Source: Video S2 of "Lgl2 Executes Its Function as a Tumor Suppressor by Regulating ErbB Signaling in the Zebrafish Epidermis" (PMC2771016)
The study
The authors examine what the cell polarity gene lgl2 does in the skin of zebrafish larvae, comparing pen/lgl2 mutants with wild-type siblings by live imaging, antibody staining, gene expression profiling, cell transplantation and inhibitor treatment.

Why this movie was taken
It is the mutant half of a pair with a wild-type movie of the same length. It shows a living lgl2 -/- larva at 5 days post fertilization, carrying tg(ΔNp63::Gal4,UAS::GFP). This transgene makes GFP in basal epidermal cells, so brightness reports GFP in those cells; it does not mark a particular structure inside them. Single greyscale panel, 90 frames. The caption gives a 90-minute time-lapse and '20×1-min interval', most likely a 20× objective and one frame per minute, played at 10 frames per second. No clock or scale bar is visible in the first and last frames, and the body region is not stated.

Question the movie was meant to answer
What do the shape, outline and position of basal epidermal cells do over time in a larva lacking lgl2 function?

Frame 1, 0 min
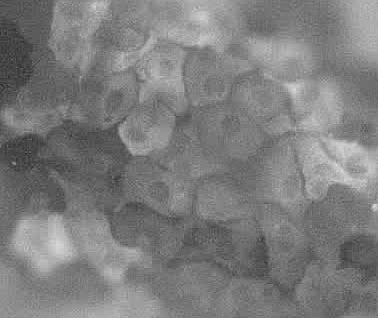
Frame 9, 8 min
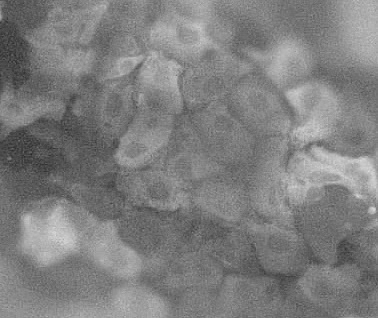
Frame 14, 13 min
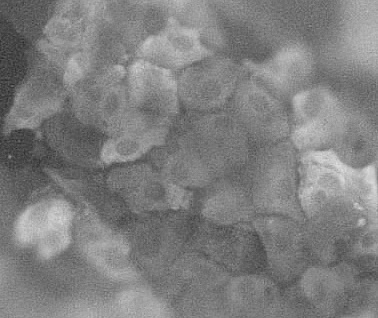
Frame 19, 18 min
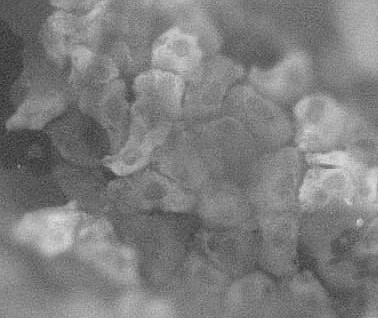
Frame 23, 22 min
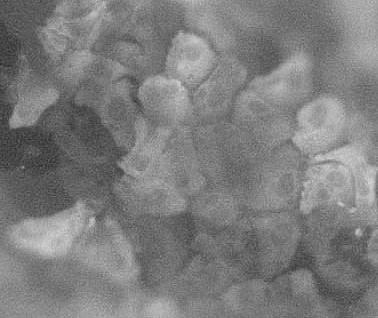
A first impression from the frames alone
Strong shape change with little change in neighbour order. The frames show the three central bright cells changing between crescent, block, rod, teardrop, ring and star shapes. By their probable nuclei I can still follow them in the same top-middle-lower order at 0, 25, 43, 62 and 90 min, and the bright pair opposite also keeps its order. It is established that epithelia can flow by neighbour exchange or stay caged while cell shapes fluctuate. My inference is that this mutant layer is closer to caged: active edges with a largely conserved arrangement. This differs from calling the cells migratory, and it would mean that loss of Lgl2 frees cell edges before it frees cell positions.

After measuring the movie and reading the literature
Mutant skin cells keep order but can slip
In one fish larva lacking Lgl2, four stacked skin cells kept their order while changing shape, but two of nine tracked cells moved most of a cell width and one cell wedged between two neighbours, so the movie does not show that the cells are held in place.

The tests that would separate a caged layer from a flowing one, an exchange rate for all cells in 3D and displacement over hours, cannot be run on these movies. What follows rests on one larva, one focal plane and hand-read nuclei.

The first reader was right about order. Four of four stacked cells keep their top-to-bottom sequence from frame 6 to 89, and no identity swap appears in dense frames, though the middle cell's nucleus is hidden in about frames 10-23. Shape changes strongly, as patch correlation shows: 0.61 after 79 frames, against 0.97 and 0.99 in the two wild types.

Position is a mixed picture. Of nine reliable nuclei, two moved more than three quarters of a cell width after drift correction, and five moved less than half. Six of twelve measured pairs shifted by more than half a width and six did not; all three pairs within the column stayed close together. So the column moved as a unit and sheared against the cell on its right, whose direction from the middle cell turned by 40 degrees.

One neighbour separation is visible. The middle cell and its right-hand neighbour touch early; later the top cell's lower end lies between them with sharp borders, at frames 60-80. The top cell seems to meet the cells beneath only briefly, and withdraws by the end, so a complete, lasting exchange is not shown. Overlap in depth could explain part of it, and two line profiles did not show the new contact clearly.

In the second mutant movie a very bright cell moved about 160 px in 119 frames and a tether between labelled cells disappeared, though focus or saturation may contribute. Both wild-type movies are nearly unchanged.

The paper already reports shape change, net displacement and sheet-like movement, and Fig 2F shows stills of this field. Nearest other work, on Atp1b1a, describes dissociation and re-association of basal cells and a genetic link to lgl2. What remains new here is small: an order count, displacement values and one separation event.

I favour a cohesive, loosened sheet at about 60%, with a nearly caged layer at 20%. The proposed sequence, edges freed before positions, is not supported: neither mutant movie shows the onset. Weakened adhesion as the cause is untested here. A nuclear marker with uniform membrane label, imaged in 3D for several hours in mutant and wild type, would decide it.

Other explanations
1) Closer to caged, active edges (the first reader's view), about 20%. For: order in 4 of 4 stacked cells, 5 of 9 nuclei under half a width, 6 of 12 pairs nearly fixed, one separation only. Against: shear of the column against R, T between M and R, displacement in S4. Its added claim, edges before positions, has no support, because neither mutant movie shows the onset.
2) Overlap or focus: T slides over or under M and R, so no contact is really exchanged, about 15%. For: cells overlap brightly at frames 33-50, borders are blurred at frames 29-46, T's lower end later withdraws. Against: sharp borders on both sides of T at frames 60-80. It would not remove the displacement.
3) Rigid sheet or whole-animal movement, about 5%. For: most nuclei move down, with about 9 px drift. Against: M moved 45 px while E moved 5, and M-R rotated 40 degrees.

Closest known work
Nearest opened: PMC4973367 (passages read). Zebrafish basal keratinocytes lacking atp1b1a show partial EMT with processes and 'dynamic dissociations and re-associations of cells' in 95-min imaging; wild type is stable; genetic interaction with lgl2. Same tissue and class of behaviour; different gene and stage.
PMC2771016 (source, passages read): same movie; shape change, displacement and sheet movement are reported. Left as new: the order count in four cells, displacement values, and one in-plane separation event.
PMC8291973 (passages read): keratinocyte motility in hai1a mutants and PMA-treated larvae; no neighbour-order measure in the passages read.
PMC7542457 (passages read): jammed cells caged by neighbours, and unjamming versus partial EMT in airway cells; conceptual match.
PMC10446194 (abstract in search only): related epidermal pre-neoplasm with polarity defects.

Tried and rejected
Optical flow alone failed where bright cells overlap (up to 24 px off), so nuclei were read by hand. Patch-matching shifts were not used as evidence: the search is capped near one cell width, and wild-type S1 itself shows a median of 0.24 cell width at lag 79, against 0.73 here, 0.83 in S4 and 0.09 in S3. The T-C and T-S line profiles did not show a contact clearly, which counts mildly against a full exchange. Segmentation of dim cells was not attempted because borders blur. The dim cell left of M could not be followed after about frame 60.

